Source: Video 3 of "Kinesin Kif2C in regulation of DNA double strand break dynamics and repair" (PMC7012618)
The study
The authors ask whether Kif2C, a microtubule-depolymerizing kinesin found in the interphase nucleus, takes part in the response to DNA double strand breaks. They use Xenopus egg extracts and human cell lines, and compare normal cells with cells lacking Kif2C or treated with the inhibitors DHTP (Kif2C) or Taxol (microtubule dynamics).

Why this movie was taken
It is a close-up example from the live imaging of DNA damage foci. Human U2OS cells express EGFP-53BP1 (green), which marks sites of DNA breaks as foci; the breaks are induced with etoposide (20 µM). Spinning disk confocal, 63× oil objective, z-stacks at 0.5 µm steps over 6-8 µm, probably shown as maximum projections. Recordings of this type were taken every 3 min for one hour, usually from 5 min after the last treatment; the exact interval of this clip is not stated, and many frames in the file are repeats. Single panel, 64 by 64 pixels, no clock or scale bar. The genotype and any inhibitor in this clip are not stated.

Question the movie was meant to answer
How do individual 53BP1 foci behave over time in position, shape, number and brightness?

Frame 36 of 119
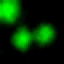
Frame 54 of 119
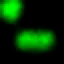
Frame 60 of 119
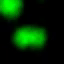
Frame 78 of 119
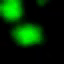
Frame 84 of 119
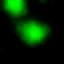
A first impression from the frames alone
Two 53BP1 foci held at a nearly constant spacing join abruptly in one recorded step. Seen: from frame 1 to frame 53 the peaks of the small pair move apart and together, but by eye they stay within about 0.36 to 0.45 of the field width, with no steady approach. Between frames 53 and 54 (one new image after repeats) the spacing drops by roughly 30%, 53BP1 fills the gap almost to the level of the centres, and two faint peaks remain. By frame 60 one peak dominates. Earlier measurement put the combined signal nearly unchanged, which favours redistribution over recruitment. Known: damaged chromatin domains can cluster, and nuclear microtubule forces and Kif2C are under test in this study. Inference: a confined pair that then snaps together suggests a barrier or tether that yields, or a short directed pull, rather than gradual diffusion.

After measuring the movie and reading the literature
Two DNA-damage spots merge, but not instantly
Two neighbouring spots that mark broken DNA stay apart for nine recorded images and then merge over several more; this is the paper's own single example of "foci fusion", and one event sampled every few minutes cannot show whether something held them apart or pulled them together.

53BP1 foci mark chromatin around DNA breaks, and neighbouring foci in human cells are known to merge. This clip shows one merger, the only one available: 0 of 2 comparable movies contain another. Its 119 frames hold 20 different images, probably 3 min apart (inferred). The tests that would settle mechanism (depth, faster sampling, known treatment, more events) cannot be run on it.

The raw description is largely right. For nine images the foci keep a fitted spacing of 22.6-28.1 px. At frame 54 it drops from 24.8 to 17.1 px, the gap fills to 0.91 of the dimmer centre, and by frame 60 one peak remains.

"In one step" is too strong. The fall continues to 13.6 and 11.9 px, and a ramp of a few intervals fits better than an instantaneous step. The three images before already show a stronger bridge (0.44-0.49 against 0.03-0.28) and a smaller mean spacing, though the spacing trend is not significant (p=0.13).

Does the course imply a tether or pull? The steady spacing does not: 2 of 2 unjoined pairs are equally steady, and free random walks stay apart for nine images in 59% of simulations. The jump speaks the other way. It is about three times the earlier rms; only 1.8% of simulated free walks that join do so in so large a step, rising to 13.5% if step size is underestimated. Its probability as largest of ten steps is about 0.08, in a clip chosen to show fusion. Plain diffusion alone therefore fits poorly. Shape change and cohesion after contact could supply the difference without a motor, but that is inference. I cannot tell between these.

Nor is mixing proved. Overlap at different depths in a maximum projection, tested with the clip's own foci, gave the measured bridge in 0 of 1296 combinations; simple addition gave it in 49%. Side-by-side contact within the blur would look alike. The joined state persists in 11 of 11 images, which favours real contact.

The paper calls this video "An example of foci fusion" and counts such events in Figure 5H, fewer with Kif2C loss, DHTP or Taxol. None of the figures opened plots spacing between two foci. The nearest other work finds that 53BP1 foci fuse slowly into non-spherical products (PMC10620078); others report pairing mostly from within 2 um (PMC5290537) and merging in U2OS cells (PMC5855741). The event is already reported; what remains is one coarse spacing curve.

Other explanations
1. Tether or barrier that yields, or a short directed pull (the reader's view): about 10%. For: contact step too large for most free walks (1.8%); earlier steps anticorrelate (lag-1 -0.40) and net drift is -1.2 px against 7.2 expected. Strongly confined walks give such a step in 35% of their joins, but only about 1% of them join within 20 images, so confinement would also need an escape or pull. Against: eight steps only; shape noise gives the same anticorrelation; 2 of 2 unjoined pairs are equally steady; approach continues after frame 54.

2. Overlap without contact: about 7%. Different depths in a maximum projection: moving the clip's own pre-join foci to 17 px, at all tested rotations, reproduced the measured bridge in 0 of 1296 combinations (greatest 0.79, measured 0.91); at 13.6 px also 0 of 1296. But adding signals reproduced it in 49% and 92%. So the filled gap does not by itself prove that the two mixed: two unchanged foci side by side within the blur, or a sum projection, would look alike. The paper states maximum projection only for figure panels. Persistence in 11 of 11 images argues against passing over; total signal falling later is compatible with overlap.

3. Splice, drift or display artefact: about 2%. The corner focus moves only from (8,10) to (10,8) px at frame 54, and image changes as large occur elsewhere (22.6 at frame 54; 25.1 at 84).

4. New 53BP1 recruited into the gap as sole cause: about 1%. Signal does not rise at the join.

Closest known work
Nearest: PMC10620078 (opened): 53BP1-GFP foci in DIvA cells fuse slowly and mostly do not give a round uniform product (capillary velocity 0.003 um/s), imaged at 40 s. Same: fusion, slow filling, uneven merged shape. Differs: enzyme-induced breaks, super-resolution. Left as new here: only one coarse spacing curve.

PMC7012618 (source, opened): same event, named and counted; no pair-distance curve.

PMC5290537 (opened): live mCherry-BP1-2 foci; more than 93% of pairings arise by movement of separate foci, more than 85% from within 2.0 um. Differs: radiation, fibroblasts.

PMC5855741 (opened): 53BP1-GFP in U2OS, one image per minute; confined random walk, merging of 16-24% of foci per nucleus. Differs: radiation, single plane.

PMC7000754 (opened): yeast Rad52 droplets fuse with nuclear microtubule filaments; supports an active pull, but another protein and organism.

PMC12461648 (opened): 53BP1 focus shape classes; cites frequent fusion and rare fission.

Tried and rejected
Instant step against ramp: ramp preferred. Idealised round-focus overlap simulation suggested the gap was fuller than any overlap could give; with the clip's real focus shapes this fails for added signals (49% reach it) and holds only for maximum projection (0 of 1296), so I narrowed the claim. "A free random walk explains the jump": rejected at the measured step size (1.8%); it explains only the steady spacing. Native pixel size from periodicity: no usable grid, so no um values and no test against the paper's displacement curve. Intensity conservation as proof of redistribution: set aside because of clipping and earlier fluctuation.

